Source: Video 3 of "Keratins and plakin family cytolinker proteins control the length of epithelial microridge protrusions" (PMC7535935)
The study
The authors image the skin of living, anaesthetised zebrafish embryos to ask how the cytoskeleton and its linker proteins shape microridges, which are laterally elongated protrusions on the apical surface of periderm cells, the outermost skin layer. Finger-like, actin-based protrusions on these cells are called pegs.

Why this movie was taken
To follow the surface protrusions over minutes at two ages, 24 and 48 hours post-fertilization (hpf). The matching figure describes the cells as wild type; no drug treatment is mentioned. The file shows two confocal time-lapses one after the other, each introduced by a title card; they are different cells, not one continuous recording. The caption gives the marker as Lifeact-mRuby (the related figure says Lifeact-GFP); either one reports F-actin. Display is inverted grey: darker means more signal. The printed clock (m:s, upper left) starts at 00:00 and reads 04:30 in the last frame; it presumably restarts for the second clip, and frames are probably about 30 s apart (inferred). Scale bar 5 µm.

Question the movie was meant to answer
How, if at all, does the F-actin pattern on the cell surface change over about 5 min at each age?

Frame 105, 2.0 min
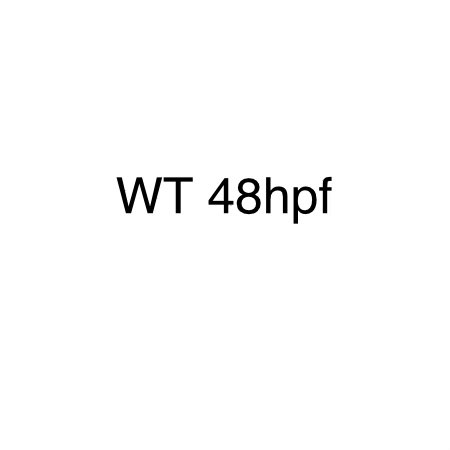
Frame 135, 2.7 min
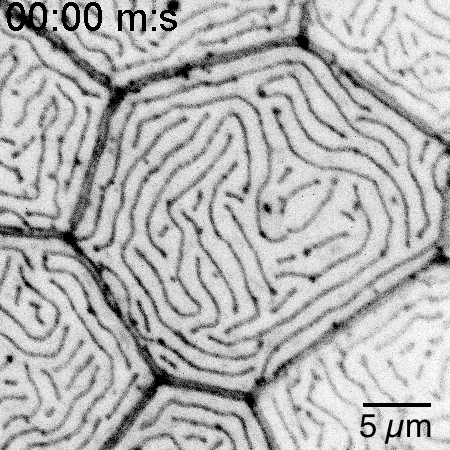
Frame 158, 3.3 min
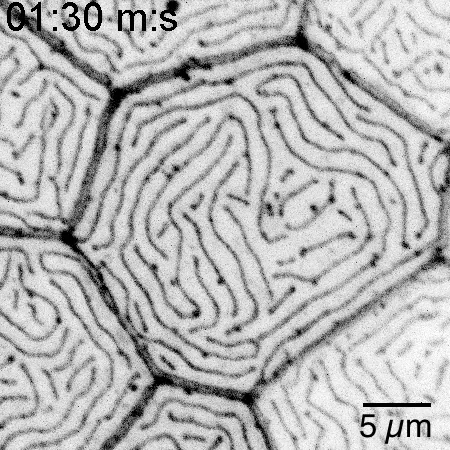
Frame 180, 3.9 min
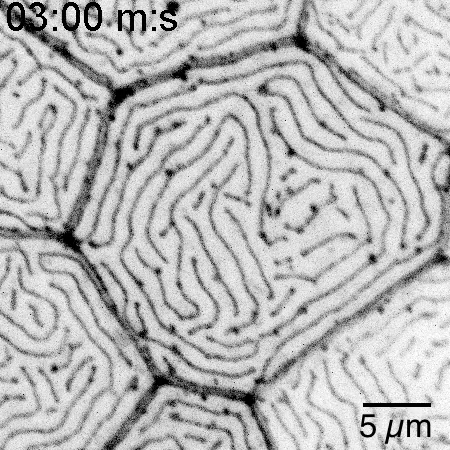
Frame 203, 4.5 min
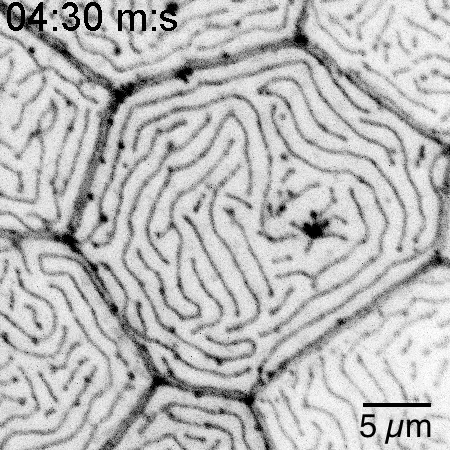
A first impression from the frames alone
An isolated short rod docks side-on to a long ridge and forms a lasting branch in the packed region. Seen: a short rod lies free between two long ridges from 00:00 to 01:00. At 01:30 it reaches toward the ridge beside it. By 02:00 it meets that ridge where there is a dense F-actin spot, and the side branch is still attached at 04:30 after the spot has faded. The notes place most connection changes in the sparse patch and describe branching as rare; this is a branch forming among crowded ridges. The dense spot at contact suggests actin assembly or local pulling accompanies the joining (inference). Side-on joining also differs from the end-to-end joining usually described.

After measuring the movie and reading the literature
Short skin ridge joins a neighbour's side
On one living fish skin cell, a short free-standing surface ridge closed a half-micrometre gap within 30 seconds and joined the side of a longer ridge; a bright actin spot appeared there one frame later, and the link was at its thinnest since joining in the last frame.

Two tests this finding needs cannot be run: a membrane marker to prove fusion, and a myosin or Arp2/3 reporter to show the cause. A third, whether the order of events repeats, was run and came out against.

Microridges are low folds on the surface of fish skin cells, filled with constantly renewed actin. The first reader saw a short isolated ridge dock onto the side of a long one in a crowded part of a 48 hpf cell.

The event is in the pixels: one event in one cell. The clip has ten distinct images, 30 s apart. In three of three early images the rod, about 1 µm long, is free, with its tip about 0.5 µm from the neighbour. Between 60 and 90 s the weakest point between them rises from 0.19-0.29 to 0.93 of ridge brightness, and in seven of seven later images it stays clearly above the free state. The far end hardly moves as the gap closes, and the contact is well away from either end of the long ridge.

The first account needs correcting. Joining is complete by 01:30. The bright spot follows at 02:00 and weakens without vanishing. The link is at its thinnest since joining at 04:30, and two readings then call it detached: a fixed threshold on the rod axis and the authors' overlay in Fig 8A. "Lasting" is supported for about three minutes only. The kink in the long ridge is partly the spot's own brightness: it shrinks a few pixels to either side.

Does it generalise? Three other contacts in the same cell have bright spots, but I chose them by eye. Of three joins that can be timed, link before spot holds in one; in another they appear together, and in the third the spot starts first. The other two links last four and two frames. In Video 4 there is no clean repeat, though the census undercounts.

The kind of event is known. In passages I opened, living microridges bend, merge and break, and their branching changes (PMC4309568), and bright actin clusters at 48 hpf go with local merging and splitting (PMC10238495). Myosin-driven fusion and fission are credited to a 2021 paper I could not open. The passages read in the source paper do not describe this event.

What remains is one clear end-to-side join of F-actin structures in a packed region, with a spot that is unlikely to be chance (about 2-4% of ridge windows) but whose cause is untested. It is a good illustration of known remodelling and of little wider interest.

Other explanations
1. Overlap below resolution without joining, in a maximum projection (Methods: z-stacks projected for display). For: authors' thresholded Fig 8A shows a gap at 4.5 min, and the link falls to 0.60-0.64 then. Against: near-full brightness at 90-240 s. About 0.10.
2. Membrane ridge already continuous, F-actin filling in later. For: plakin structures can be longer than actin pegs and precede actin (source, a check, at 19-24 hpf). Against: no direct evidence. About 0.15; compatible with actin-level joining.
3. Drift, focus or splicing. Against: smooth drift <3 px and steady contrast over the cell. About 0.02.
4. Spot coincidental to the joining. A window reaches the 98th percentile within two frames in 3.9% of cases; but the site was picked partly for its spot. About 0.1.

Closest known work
Nearest opened: PMC4309568 (Lam 2015, passages). Same: periderm microridges constantly bend, merge and break in vivo, with connecting and breaking shown; the abstract reports changing branching. Differs: passages do not separate end-to-side from end-to-end or describe a spot at the join; its figure could not be viewed.
PMC10238495 (2023, passages). Same: moving bright actin clusters at 48 hpf coincide with local growth/shrinkage, merging and splitting. Differs: population flow statistics, no single T-junction.
PMC11942550 (2025, passages): frog multiciliated cells; calcium bursts, via myosin, fuse actin structures and raise junction number. Different cell type.
PMC6704121 (passages): branched actin network and Arp2/3 in microridges; no such event found.
NOT opened: van Loon et al. 2021, Mol Biol Cell (not in the collection under the id tried; not found by search). As cited in checks, myosin II minifilaments promote fusion and fission; probably the nearest result of all.
Left as new: only the description of one end-to-side join in a packed region.

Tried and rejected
- Link-then-spot as a general order: 1 of 3 timed joins. Dropped. Contact C is linked or ambiguous from the first frame, and cannot be timed.
- Kink as evidence of pulling: shrinks off the contact axis, though ridge displacements of 3 px or more are rare (0.7% of ridge pixels). Not decisive.
- First merge census missed the target and was discarded. The corrected one finds it (listed twice, at 90 and 120 s) but not A or B, so it undercounts. Thresholds differ between clips, so no rates are compared. Side-on flags in the 24 hpf clip (3 of 15) and head-rod clip (2 of 18) were short-lived, blurred or pre-existing by eye.
- Junction counts per frame (16-24) include thick spots; not used.
- A fixed threshold along the rod axis read the branch as detached at 270 s, in line with Fig 8A; the best-path measure gives a weak link, 0.60-0.64. Both are reported.
- Brightness falls about 8% over the clip, so ratios to ridge brightness were used.

